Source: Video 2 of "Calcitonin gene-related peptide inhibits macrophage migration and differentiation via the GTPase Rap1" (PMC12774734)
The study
The authors ask whether the sensory-neuron neuropeptide CGRP affects macrophages, which are precursors of the cells that resorb tooth roots after replantation. They use a rat tooth replantation model and cultured mouse bone marrow-derived macrophages (BMMs), testing migration, cytoskeleton, differentiation and signalling.

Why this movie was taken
It is one of three live recordings of the CGRP-treated group (two others show untreated controls), made to complement fixed-cell staining of filopodia and adhesion sites. BMMs come from C57BL/6J mice; CGRP was used at 10^-8 mol/L in the culture experiments. The image is greyscale, with no fluorescent marker described; the imaging method is not stated. The white box marks a magnified area and the red arrow indicates the BMM to follow. The supplement calls it 20-second imaging, but this may be playback length; real frame interval, elapsed time and scale are not given.

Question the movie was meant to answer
In the presence of CGRP, what do the macrophage's shape, protrusions and position do over the recording?

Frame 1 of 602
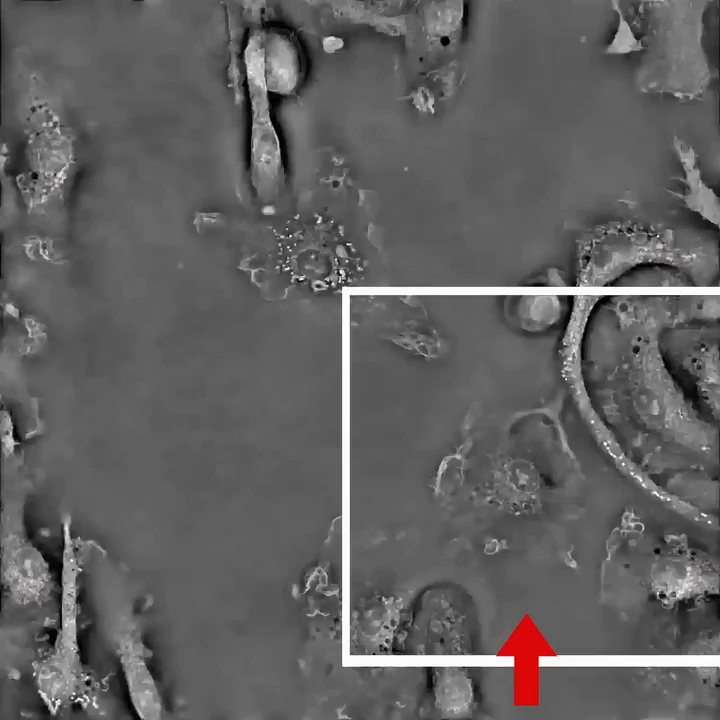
Bone marrow-derived macrophages crawl by polymerising actin beneath the membrane, which pushes out thin lamellipodia, ruffles and filopodia. Adhesions grip the dish and actomyosin pulls the rear along. A cell that moves in one direction usually keeps one dominant front, whereas a cell that ruffles on many sides tends to stay put, sampling its surroundings and taking up fluid. These macrophages are in CGRP, which in other cells acts through the CLR/RAMP1 receptor, often raising cAMP, a signal that can alter both actin and adhesion. The movie asks what shape, protrusions and position do under the peptide.

The arrowed macrophage begins widely spread and very thin. Its nucleus sits in a granule-rich central body, probably with vesicles and other organelles, while the surrounding lamella is almost as faint as the bare dish. Thicker, curved ridges at its margin, on the side toward the long arched neighbour and on the opposite flank, are probably membrane ruffles, and smaller folds lie farther out. It therefore has several candidate fronts and no clear tail. Neighbours range from spread to spindle-shaped to rounded, so the culture is heterogeneous. One frame cannot show which edges are advancing, nor attribute this shape to CGRP.

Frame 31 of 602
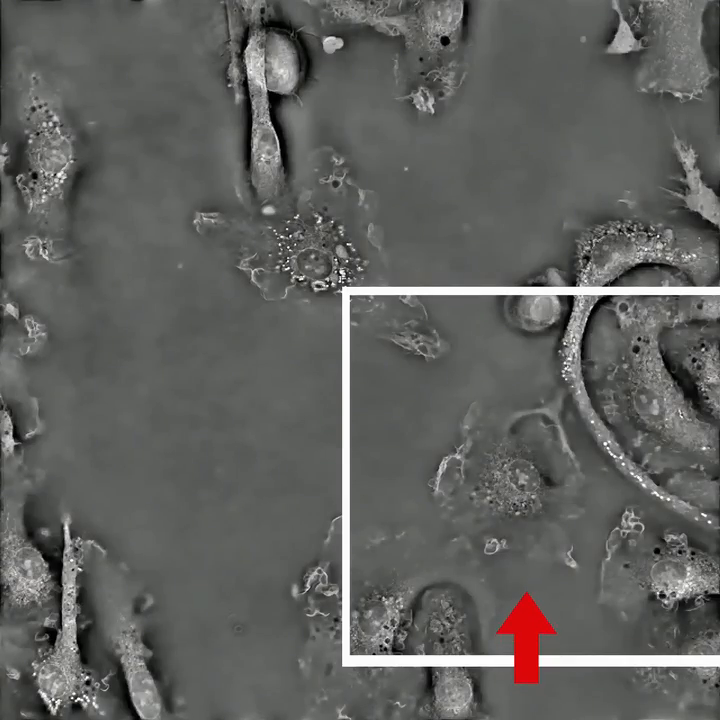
The arrowed macrophage shows no change in shape, protrusions or position: its nucleus, both large marginal ridges and the smaller outlying folds stay where they were. Its neighbours within the box are equally still, down to the granules lined up in the long arched cell. Living macrophages normally shuttle vesicles and remodel ruffles within seconds to minutes, so such complete stillness in every boxed cell suggests that this stretch is a held opening image. It is therefore not evidence that CGRP has stabilised the protrusions or arrested the cell.

The finer granules and nuclear outline emerge as the picture sharpens, not because the cell is making vesicles. They do clarify its starting anatomy: the nucleus holds dense clumps, probably nucleoli, and sits off-centre in a granule-rich cytoplasm. The flank ridge resolves into thin branching folds, supporting the ruffle interpretation, but still does not identify an advancing front.

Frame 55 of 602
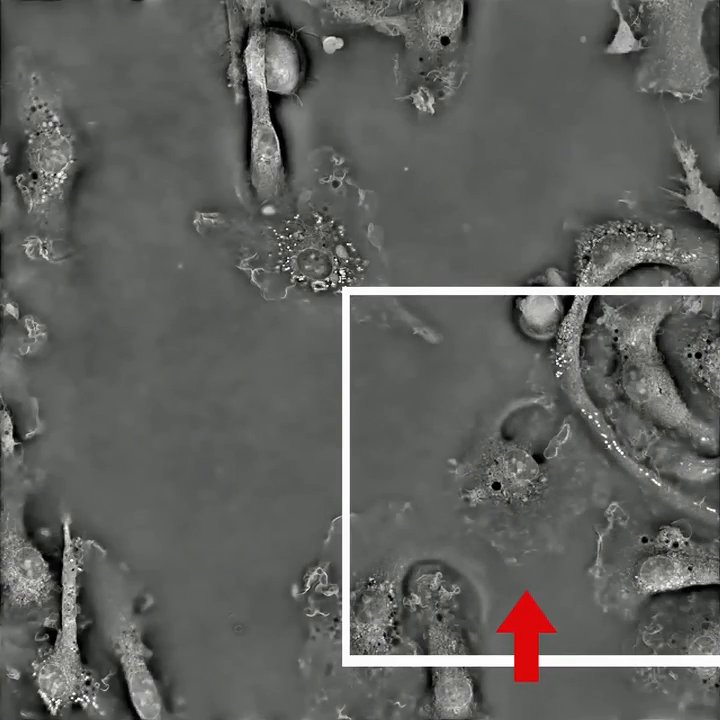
The arrowed macrophage is remodelling its edge without yet travelling. The large flank ruffle and the small outlying folds are gone, while on the side toward the arched cell the long ridge has been replaced by a short, looped fold beside the persisting arch. The nucleus has moved only about a quarter of its diameter, so protrusions are turning over around a nearly stationary body.

A dark, round vacuole now lies beside the nucleus. Macrophage ruffles can fold back and seal around fluid, so it may be a macropinosome, though its formation was not captured and fusion of existing vesicles is another possibility. Inside the box, neighbours also reshape and the arched cell's bright granules redistribute, so this activity is not unique to the marked cell.

The change arrives in one jump and is then held, so its speed cannot be read. Cells outside the box stay frozen because that region is evidently a still image, so only boxed cells can serve as comparison.

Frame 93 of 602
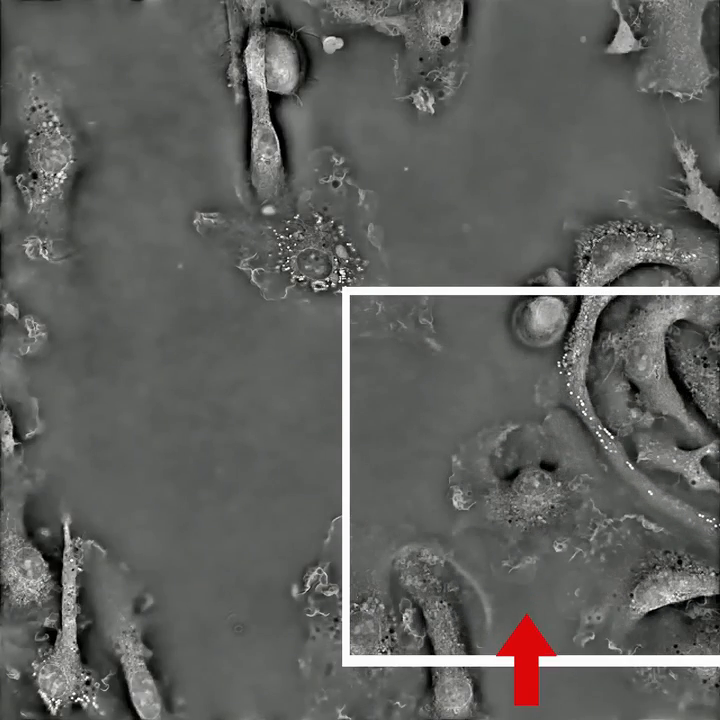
The arrowed macrophage keeps rebuilding its lamella while its body makes little headway. First its curved ridge widens into a broad fan, joined to the nuclear region by a rib between two dark hollows. Then the rib disappears and the smooth rim gives way to a ragged margin, with a compact ruffle on the flank away from the arched cell. Actin assembly probably pushes this sheet outward while contraction folds or retracts parts of it.

The nucleus shifts by roughly two-thirds of its diameter away from the fan over the two steps, so the body is not following its most conspicuous protrusion. That argues against settled front-rear polarity so far.

The round vacuole has vanished, suggesting shrinkage, fusion or movement out of focus. The hollows are less clearly vacuoles; they may be thin cytoplasm or imaging halos. Neighbours also reshape, and new branching folds appear between the marked cell and a granular neighbour, though their owner is unclear. Without a control here, none of this can be credited to CGRP.

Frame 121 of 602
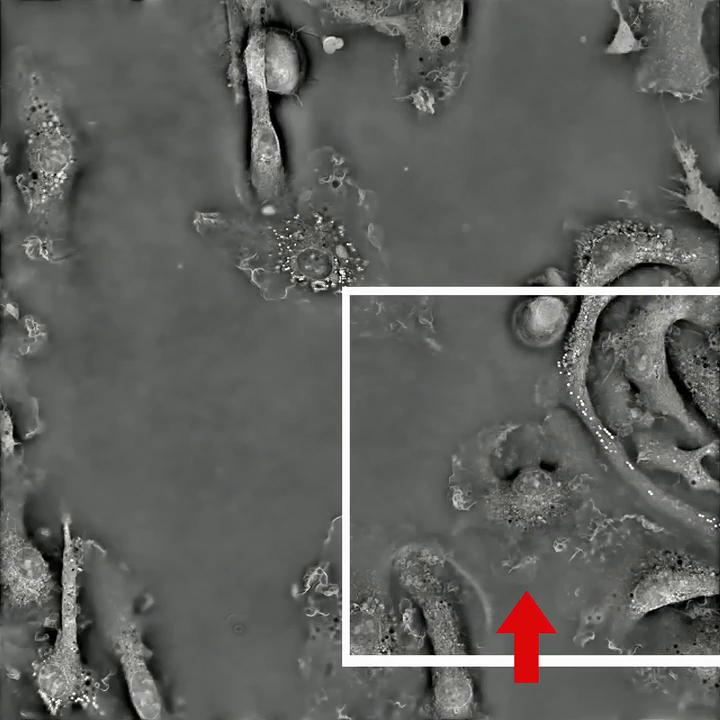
The arrowed macrophage does not visibly change: its ragged fan, the compact flank ruffle, the two dark hollows against the nucleus and the granular body all keep their form and place. The arched neighbour's bright granules also stay in the same row. Granules in living cells jostle constantly, and these cells had just been remodelling, so this is most likely one held time point while the arrow marks the cell, not a pause in actin turnover or a stabilising effect of CGRP.

The held view does show how the cell is organised. Granules, probably vesicles and other organelles, crowd the side of the nucleus opposite the fan, which itself is thin and nearly granule-free, as expected of an actin-rich lamella. That asymmetry could be an early front-rear axis, but the body's last shift was away from the fan, so which side will lead remains open.

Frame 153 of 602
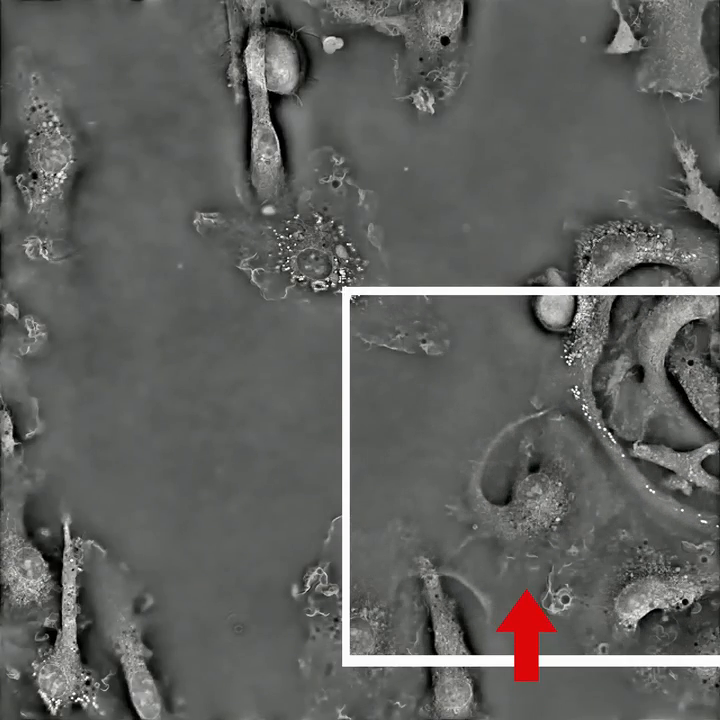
The arrowed macrophage switches from ragged ruffling to a smoother, arched margin while its body stays almost in place. First, the compact flank ruffle largely disappears and two thick arms join the granular body to a curved rim bearing a few short spikes, which could be filopodia or retraction fibres. Then the spikes go, the arm facing the arched neighbour flattens into a broad sheet, and only the opposite rim remains distinct. Actin spreading the sheet while contractile bundles tension its rim could produce this change.

The hollows widen and merge with the thin area bounded by the rim, favouring thin lamella over vacuoles. Granules now extend around the nucleus toward the flattened side, and the nucleus shifts slightly that way, weakening the fixed front-rear axis I suggested earlier.

The branching folds near the granular neighbour also clear. Below the cell, a compact ruffle gives way to a looped fold around a dark centre nearby, perhaps a macropinocytic cup, but its owner and any uptake are uncertain.

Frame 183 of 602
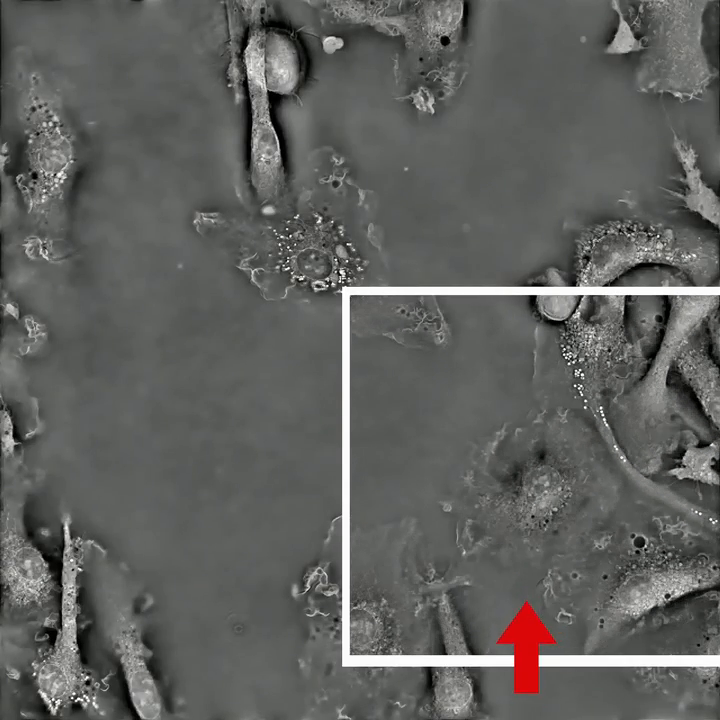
The arrowed macrophage flattens and goes back to ruffling on several sides, again without travelling. In a single step after a held image, its smooth arched rim breaks up into short, jagged folds scattered around the lamella, and the deep hollow beside the nucleus shrinks to small dark patches. The nucleus scarcely moves, while the granular cytoplasm around it looks flatter and more diffuse. Probably the tension that held the rim taut has relaxed and actin is now pushing up many small ruffles. The arched rim was therefore a passing shape, not a lasting leading edge.

The looped fold below the cell has broken into smaller ruffles, so whether it closed around fluid is unknown. A large dark vacuole appears at the granular neighbour's ruffled edge, possibly a macropinosome, but nothing links it to that loop. This neighbour has also extended and spread, while the spindle cell's tip has pulled back beside new folds. Remodelling is thus shared across the box, and its link to CGRP remains untested here.

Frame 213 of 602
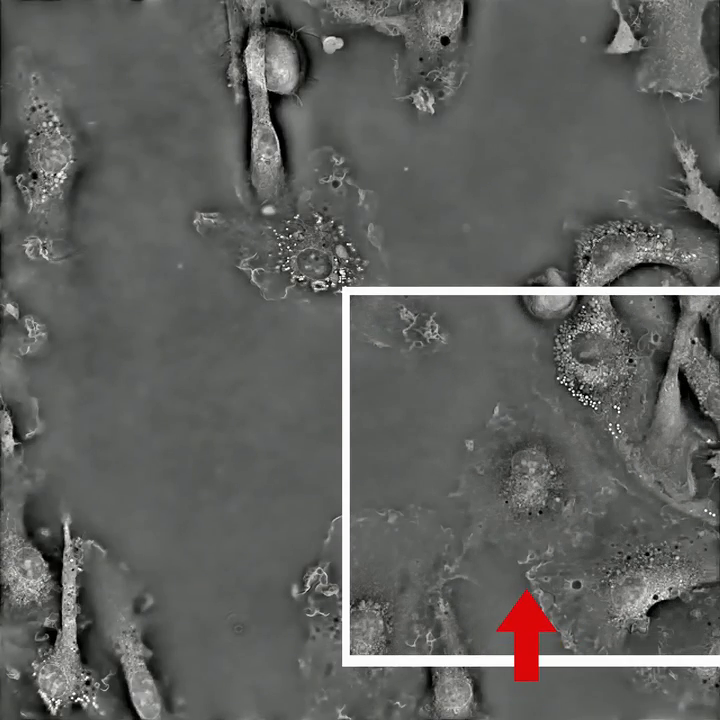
The arrowed macrophage quiets its ruffling and shifts its body into what had been thin lamella. After another held image, one step brings the nucleus about half its diameter into the area of the former hollows, which supports reading them as thin lamella rather than vacuoles. Most jagged folds vanish, leaving a faint, smooth skirt with a few small tufts on the side of the shift. Granules and small dark vacuoles gather mainly behind the nucleus, in a more compact body. Probably actomyosin is drawing the cell centre forward. However, this largely reverses the earlier shift away from the fan, so it may be back-and-forth repositioning rather than sustained migration.

The arched neighbour's nucleus, surrounded by a dense crowd of granules, now lies inside the box at the base of its arm, while the arm itself becomes thinner and flatter. The granule-rich body has probably moved in from beyond the box edge, rather than the arm's few granules having gathered into it. The granular neighbour extends a ruffled sheet; its large vacuole is gone from its former place, and a smaller one lies nearer the marked cell, though their identity is uncertain.

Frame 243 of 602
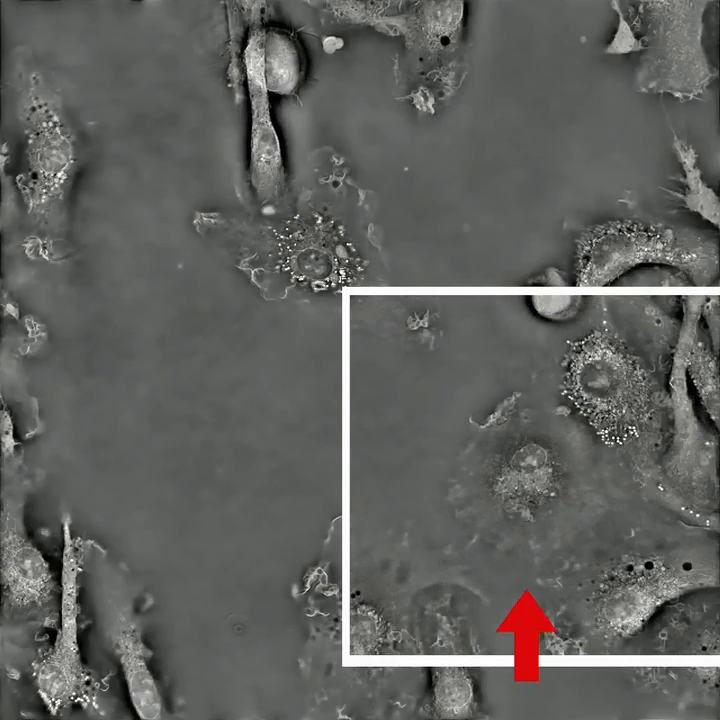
The arrowed macrophage concentrates its ruffling on one side while its body almost stays put. After another held view, a single step replaces the scattered tufts ahead of the nucleus with one large, crumpled fold, probably where actin assembly is now strongest. The nucleus creeps only about a fifth of its diameter farther toward the fold, so its previous shift is fading rather than becoming steady travel. Granules spread sideways behind it around a short trailing tuft, and the small dark vacuoles there disappear. Fold, nucleus and granules now line up in a possible front-rear axis, but earlier fronts dissolved within a step or two.

The arched neighbour becomes a compact oval, with its granules surrounding the nucleus and its body nearer the marked cell; only a few bright granules remain along its former arm. Its nucleus has moved along the line of that arm, so the body is probably advancing into the arm as it is absorbed. The granular neighbour loses its ruffled front and shows three large dark vacuoles near the nucleus. Some may be macropinosomes, possibly formed by fusion, but no uptake was captured. Meanwhile, the spindle cell's tip gains a broad, smooth fan.

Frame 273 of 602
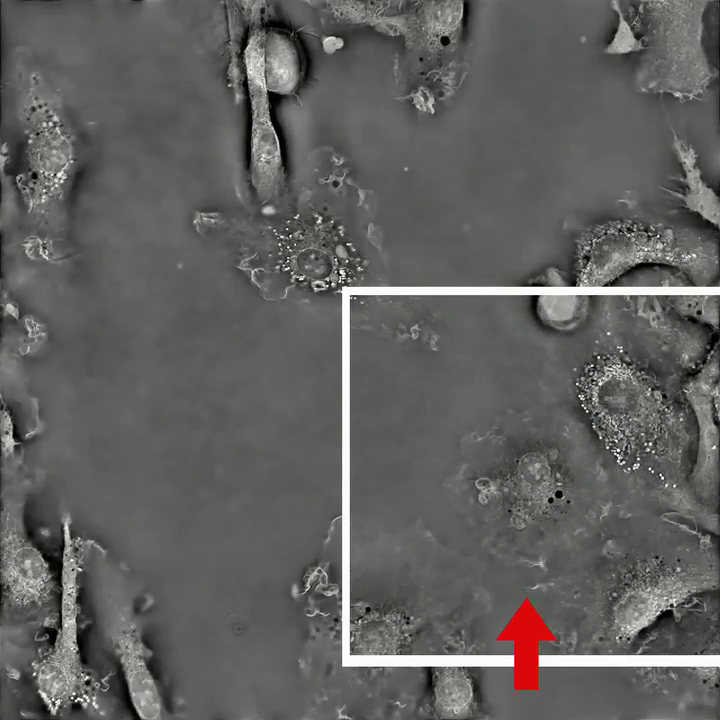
The arrowed macrophage abandons the front it seemed to be building and ruffles on several sides again. After another held view, a single step removes the large crumpled fold ahead of the nucleus. Small looped folds now sit on the cell's flank and around its granular body, with fainter ones at the lamella's edge. The nucleus slips back from the former fold by only about a quarter of its diameter. The possible front-rear axis therefore did not last.

Two dark, round vacuoles appear beside the nucleus, on the side away from the flank loops. The loops could be closing macropinocytic cups and the vacuoles earlier macropinosomes, but neither closure nor inward transport was captured.

The arched neighbour keeps moving along the line of its old arm and slides past the marked cell at nearly constant distance, with a string of bright granules ahead of it. It is travelling while the marked cell is not. The granular neighbour loses its three large vacuoles, and the spindle cell's smooth fan disappears as its thick arm leaves the box, so vacuoles and protrusions are short-lived in these neighbours too.

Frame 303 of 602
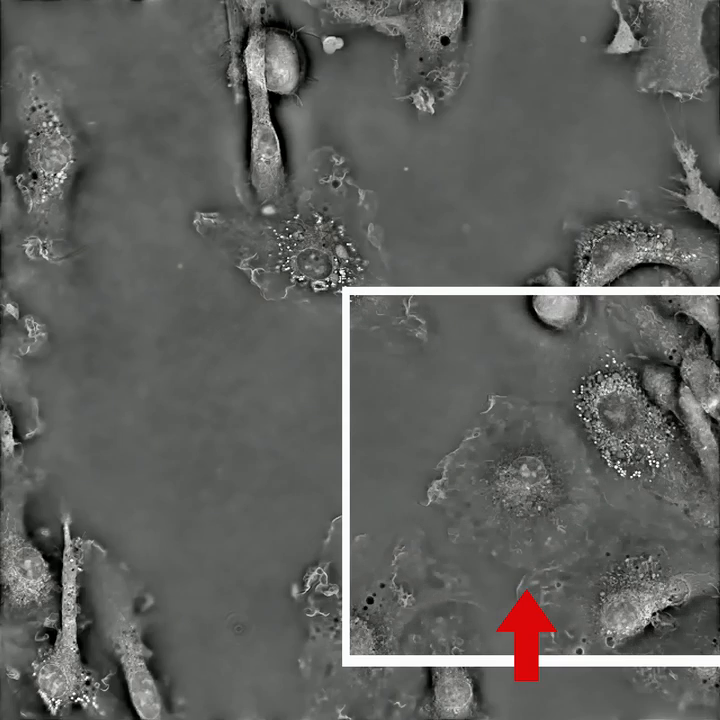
The arrowed macrophage spreads into a thin, broad sheet and builds a long ruffled margin on the side facing open dish, away from the arched neighbour. After another held view, a single step clears the looped folds around its body and replaces the faint, patchy edge with a nearly continuous crest that lies clearly farther from the nucleus. Probably actin assembly is extending the lamella there, while edge that fails to stay attached folds up as ruffles. The nucleus shifts only slightly, within a rounded ring of granules, so the edge has advanced without clear travel of the body.

The two dark vacuoles are gone. If they were macropinosomes, they may have shrunk or fused, but focus change is possible and their fate was not captured.

The arched neighbour loses the string of granules ahead of it and stays a compact oval as another cell body appears against its far side. The granular neighbour raises a nearly closed circular fold, like the open mouth of a macropinocytic cup. Whether CGRP promotes the marked cell's spreading cannot be judged without the control.

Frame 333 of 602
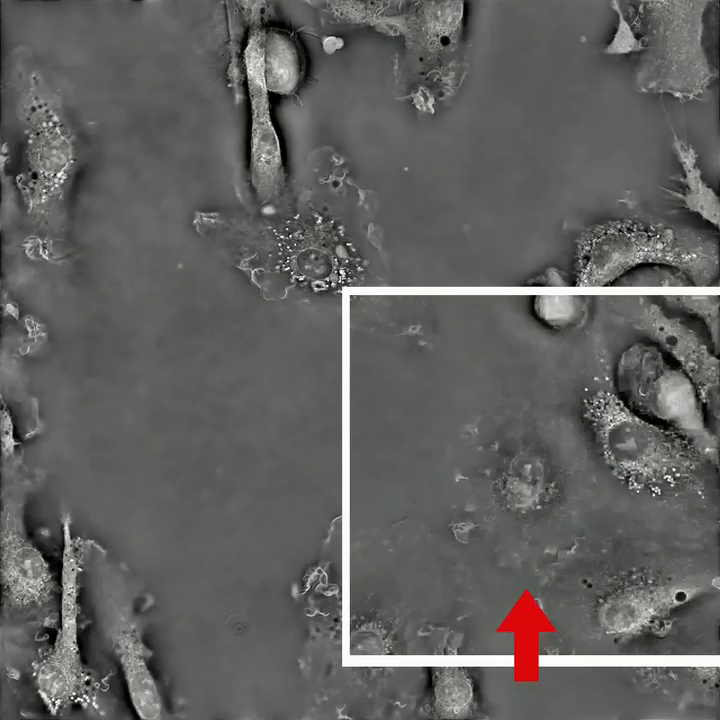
The arrowed macrophage gives up the long front it had built toward open dish, again without moving its body. After another held view, a single step replaces the nearly continuous crest with a few isolated tufts and one small looped fold, mostly closer to the nucleus. The nucleus stays almost in place within its ring of granules. Probably the edge lost its adhesions and was pulled back as ruffles, although very flat lamella could still extend unseen beyond the tufts. The spreading was therefore one more short-lived protrusion.

The granular neighbour, which had raised a circular fold, now has a large, dark, round vacuole at that spot, about half as wide as the fold and ringed by a bright rim. This fits a macropinocytic cup closing around fluid, a process macrophages carry out without stimulation [PMC4823870], but the closure fell between images.

The arched neighbour is now indented into a crescent, its nucleus and granules displaced away from a rounded, thick-looking pair of bodies against its far side. They may be pressing on it, though it was already moving that way; engulfment is not shown.

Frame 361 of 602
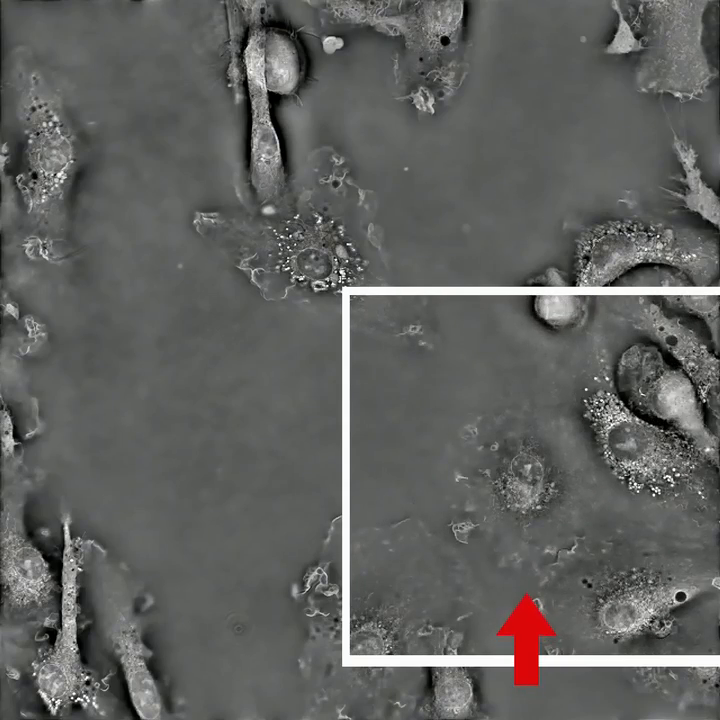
The arrowed macrophage does not visibly change: its nucleus, isolated tufts and looped fold stay in place. The neighbours' vacuoles and granules are equally still, and so is the pair of bodies indenting the arched cell. This is most likely another held time point, so it says nothing about whether the protrusions are stable or whether CGRP slows the cell.

As the picture sharpens, the macrophage's granules form a full, fine halo around the nucleus, densest on the side toward the arrow. Two of the outlying tufts also resolve into tiny closed loops, which fits small curled ruffles left on a very flat lamella. Granules crowd the centre while these small folds remain scattered on the side facing open dish, so the cell is still well spread, with no dominant front that would predict where it goes next.

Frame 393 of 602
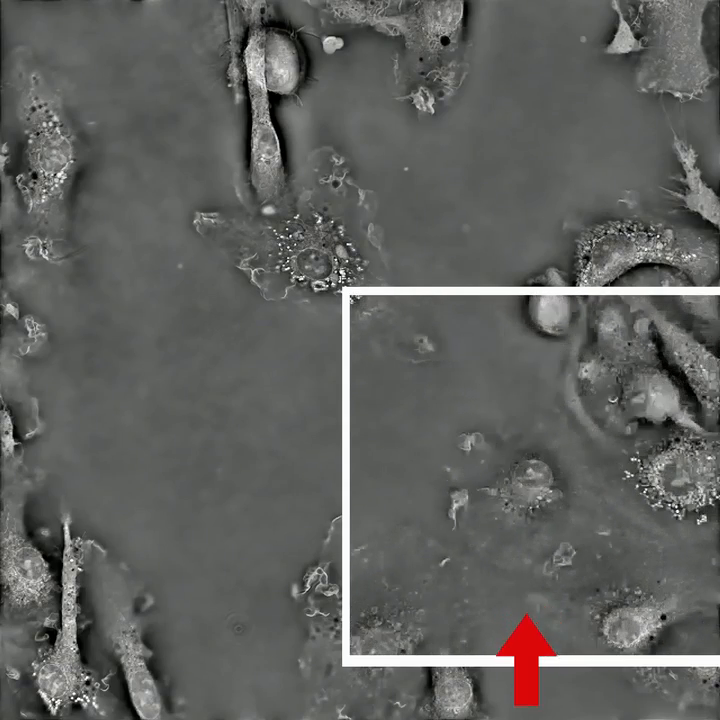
The arrowed macrophage shifts its ruffling to the flank facing open dish and then rearranges it, still without travelling. In the first of two steps, two crumpled, branching folds replace the scattered tufts there, and small dark vacuoles appear among its granules. In the second, one of those folds shrinks to a small double loop, a short process points from the granular body toward the other, a looped ruffle rises on the arrow side and the vacuoles become fewer. Actin is probably raising folds at one site while others collapse. The nucleus moves only about a quarter of its diameter, so no lasting front has formed.

Beside it, a tall, rounded body appears with fringes typical of thick cells, and is then replaced by a thin sheet with a long curved margin. Both bodies that had indented the arched cell stay in view beside it, so it seems to be an additional cell, perhaps passing through or rounding up and respreading; no division is shown. The arched neighbour loses its indentation, regains a granule ring and moves on by more than one nuclear diameter, favouring temporary crowding over engulfment. The lower, granular neighbour's large vacuole also does not persist in place.

